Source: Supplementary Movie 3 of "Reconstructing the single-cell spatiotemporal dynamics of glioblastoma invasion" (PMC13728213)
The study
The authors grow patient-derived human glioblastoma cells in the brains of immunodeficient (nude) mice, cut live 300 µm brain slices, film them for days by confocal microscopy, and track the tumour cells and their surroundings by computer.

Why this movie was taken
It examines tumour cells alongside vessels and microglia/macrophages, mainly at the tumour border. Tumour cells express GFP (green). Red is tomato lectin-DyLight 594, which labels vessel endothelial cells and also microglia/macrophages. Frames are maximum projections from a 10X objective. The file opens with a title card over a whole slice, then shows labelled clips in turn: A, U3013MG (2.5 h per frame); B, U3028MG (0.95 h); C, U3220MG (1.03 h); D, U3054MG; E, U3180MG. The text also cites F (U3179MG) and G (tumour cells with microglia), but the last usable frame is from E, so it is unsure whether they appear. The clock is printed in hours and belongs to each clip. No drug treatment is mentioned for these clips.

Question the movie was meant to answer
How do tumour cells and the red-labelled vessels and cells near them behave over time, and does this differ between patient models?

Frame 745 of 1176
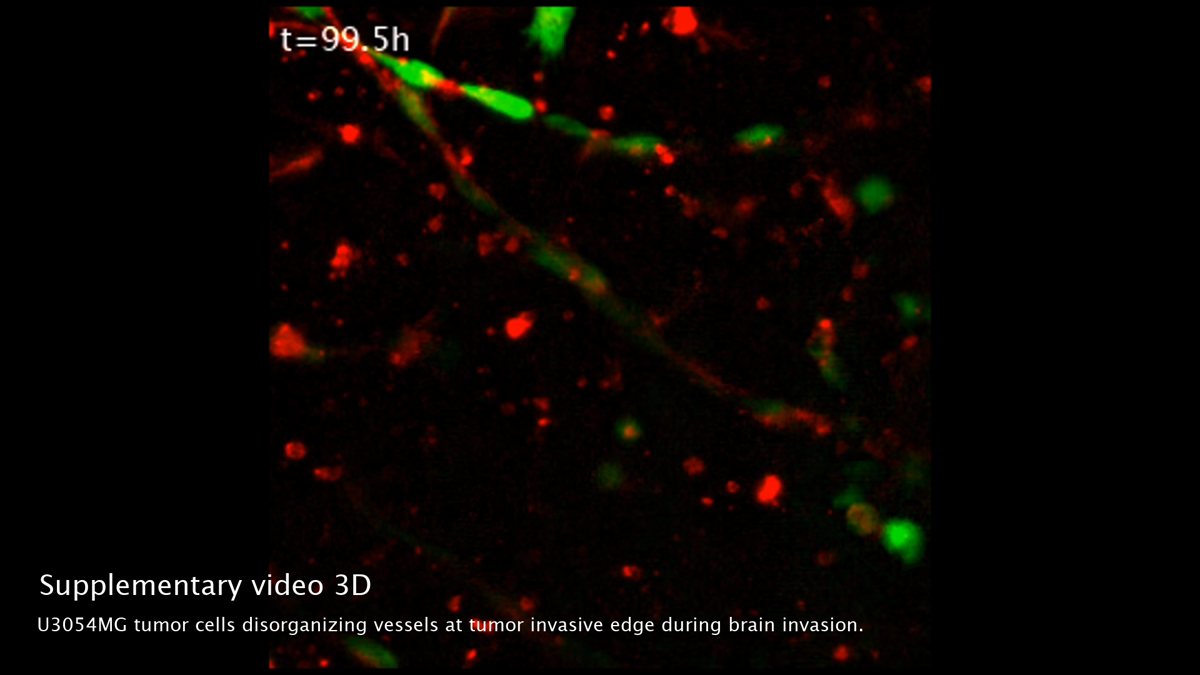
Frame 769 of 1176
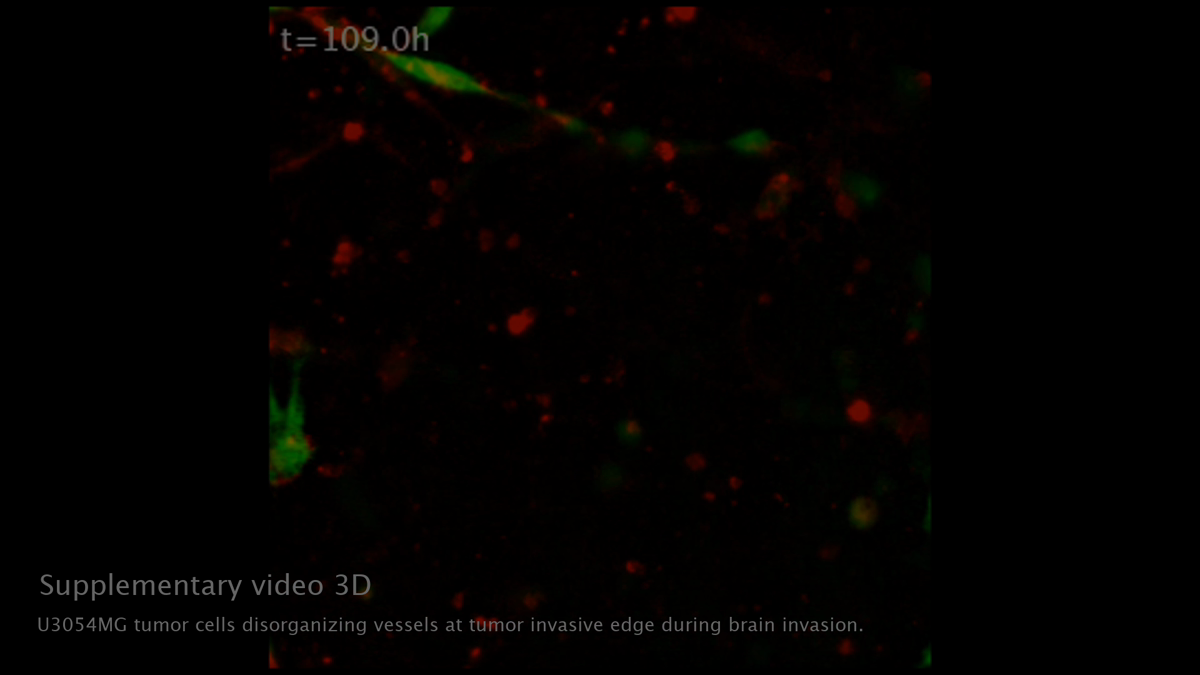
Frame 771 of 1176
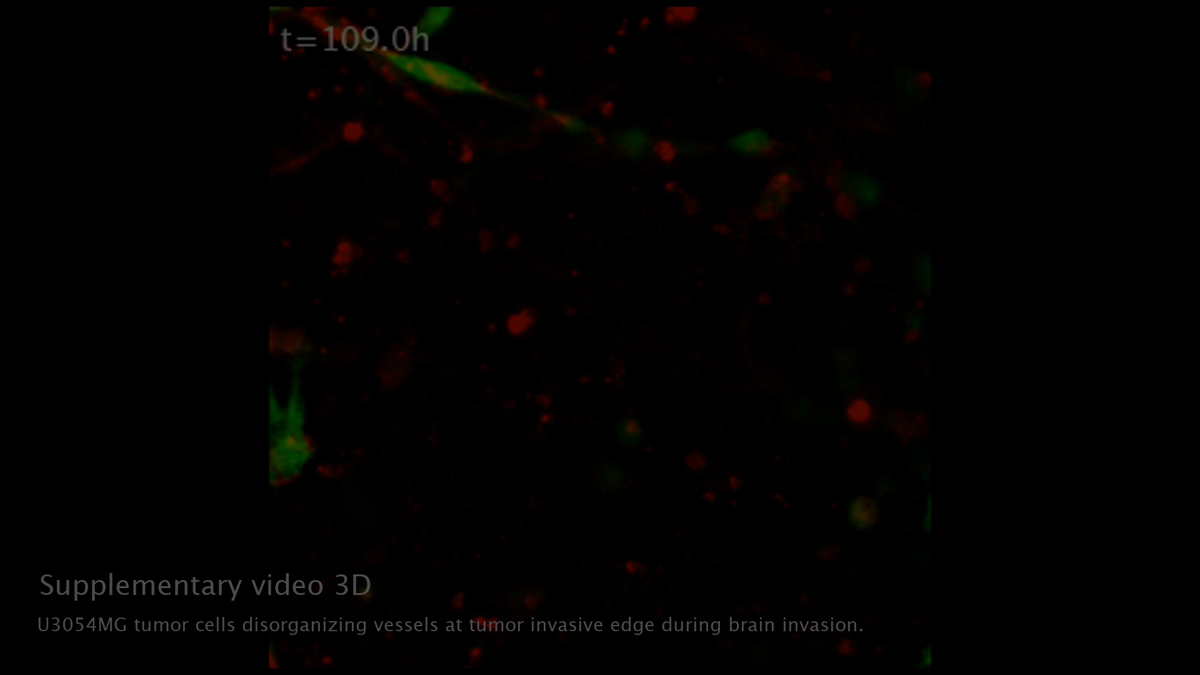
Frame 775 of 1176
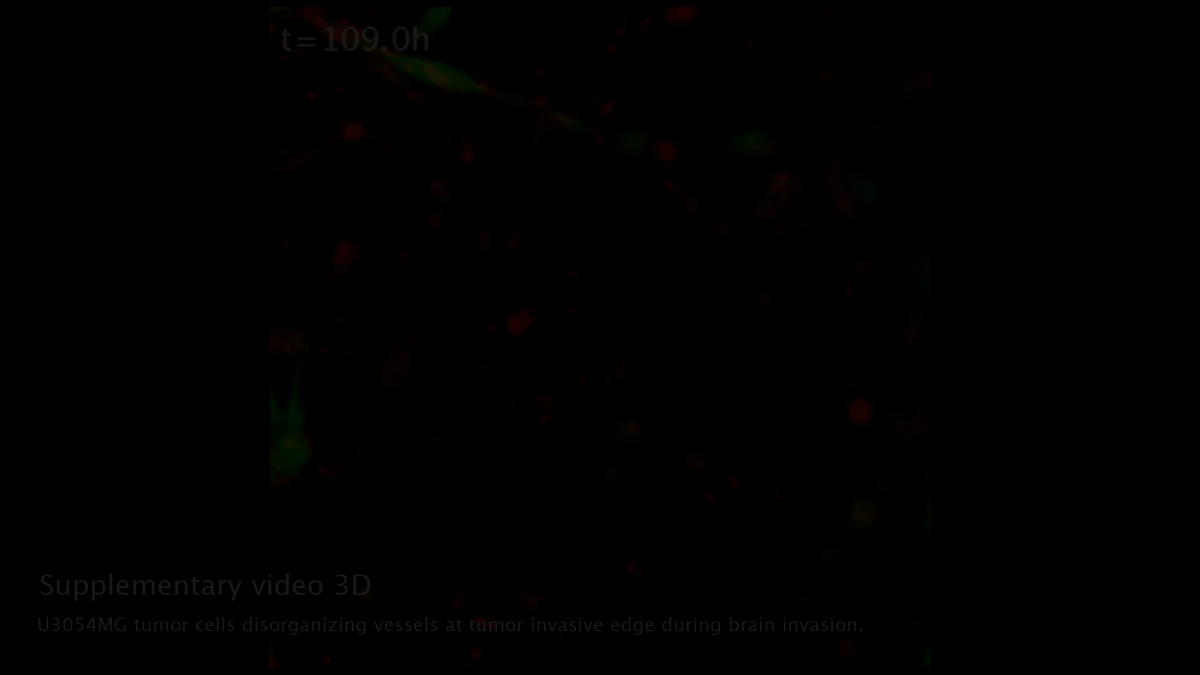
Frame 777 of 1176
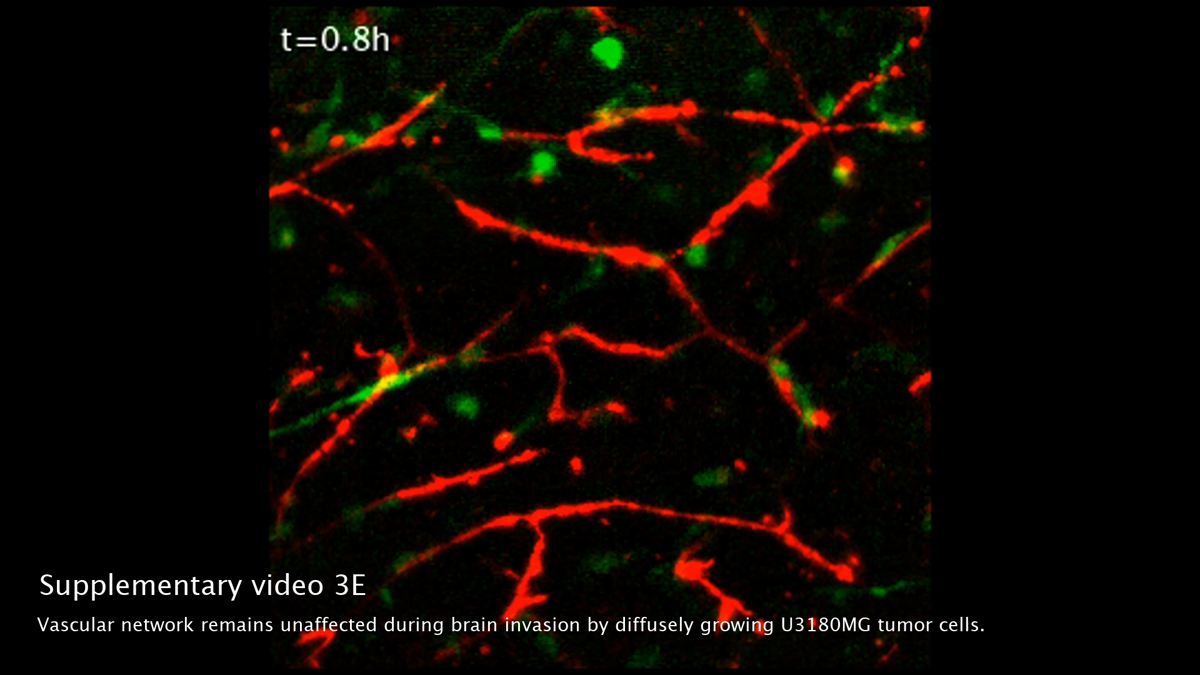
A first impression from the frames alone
The vessel appears to slide through the parenchyma without carrying nearby cells. Seen: while the fork and its side-branch node move together, the bright body beside the trunk and a small lectin-positive cluster near the arms hold nearly fixed positions from early in the clip to its end. Inference: the force acts along the vessel and the vessel is mechanically uncoupled from nearby tissue, perhaps because tumour cells opened the perivascular space or loosened astrocyte endfeet and matrix. This is separate from whether the vessel is under tension. A whole-tissue contraction should have moved these neighbours too.

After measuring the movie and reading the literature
Brain vessel slides past neighbours that stay put
At the edge of a human brain tumour in a mouse brain slice, one small blood vessel shifted about 60 micrometres and then gave way, while all five tracked spots it came closest to in the image moved less than two pixels (about one micrometre), though the depth of those spots is unknown.

Two tests this idea most needs could not be run: the depth of vessel and bodies, and the state of the astrocyte endfeet or matrix. The movie is a maximum projection with two colours.

What is seen is sound. In clip D a forked capillary beside U3054MG cells swings and slides to the lower right, one arm parts, the fork is drawn into a line, and the line is lost within one interval, leaving a stump. I tracked 81 bodies. From frame 673 they share a drift of 10-18 px that is nearly rigid. With this removed, the median of 77 bodies moves 1.3 px over about 55 h, while the lower trunk moves 70-120 px, about 45-75 micrometres by the bar of the matching figure. All five bodies that came within 15 px of the vessel moved under 2 px. Two changed side and stayed. When the trunk vanished, near and far bodies stepped equally, 0.50 and 0.49 px.

Some results weaken this. Tracking favours still bodies, about 80 of 210 per frame. The crossed bodies showed brief 6-8 px excursions, which I read as overlap with the vessel. In the three intervals before the loss, near bodies stepped slightly more than far ones (0.8 against 0.5-0.7 px). Before frame 673 the field was less rigid, with strain up to 1.1%.

Repeats are few. One U3220MG field in Movie 1 shows shifted branches among unmoved dots by eye. The U3054MG control panel of Movie 4 does not. Seven of seven U3180MG nodes in clip E stay within about 8 px, yet another U3180MG field shows offsets and another U3220MG field shows little movement. I therefore claim no difference between models.

Contraction of the layer with the bodies is excluded. Poor anchorage of the vessel is the simplest reading. Bodies on a cut surface, or a vessel freed by slicing or culture, remain open. One body that touched the fork and was left behind hints at shared depth. Pull along the vessel is not established, since the trunk also moves sideways, and loosening of endfeet by tumour cells is untested.

The paper reports disruption and, in two other models, retraction toward the tumour, and measures vessel length. Supplementary Fig. 9D shows this field at two times. Caspani and colleagues (PMC4102477) already showed glioblastoma cells pulling host vessels in slices. The still neighbourhood is the addition. The original z-stack would decide the depth question.

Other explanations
1. Bodies at another depth (about 0.35): inert cells or debris on a cut surface, with the vessel elsewhere. For: they move as a near-rigid plate from frame 673 on and barely wander, unlike live microglia. Against: one body left behind by the fork in projection. Not excluded; needs the z-stack.
2. Vessel free at the cut surface, or in softened slice tissue (about 0.3, overlaps the best explanation): decoupling by culture, not tumour. For: days of slice culture; some vessel offsets also in a U3180MG clip (1F). Against: 7 of 7 U3180MG nodes in clip E move at most about 8 px; the paper reports minimal apoptosis. Not excluded.
3. Contraction of the whole slice: rejected for the layer of the bodies (strain at most 0.6% from frame 673).
4. Registration or drift: rejected as the source of relative motion, because vessel and bodies are in the same frame.
5. Stain loss, or a different vessel coming into view: unlikely up to frame 749, as side branch and trunk are followed frame to frame. The disappearance at 749-751 could still be collapse or leaving the imaged volume.

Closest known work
PMC4102477 (Caspani 2014), opened, checks. Same: human GBM cells on mouse brain slices pull host vessels into the graft within 15 h, bend straight segments of about 60-70 um into hairpins and translocate them. Differs: seeded U87/U373 lines; mechanism assigned to flectopodia and pericytes; no comparison with neighbouring tissue in the passages read. Left as new: the measured stillness of neighbouring bodies in projection, and straightening followed by abrupt loss of the vessel.
PMC7012982, PMC7017006, PMC4264502: search abstracts only, not opened; background on co-option and barrier effects. Ten searches of titles and abstracts found no report of a vessel slipping past static parenchyma at a glioma edge.

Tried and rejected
Affine in place of rigid model: similar residual. Template tracking of fork and cluster: failed, score 0.72 each. Persistent-body displacement across clips without rotation correction: did not discriminate (median residual 3.4 px in 3D, 4.3 px in 3E, 5.6 px in 1D, 6.9 px in 3C; no persistent bodies in 3B) and the script stopped at 1E. Extra neighbour movement at the loss of the trunk: none at 749-751, slight excess in the intervals before. Depth from sharpness: not attempted on 10X projections.

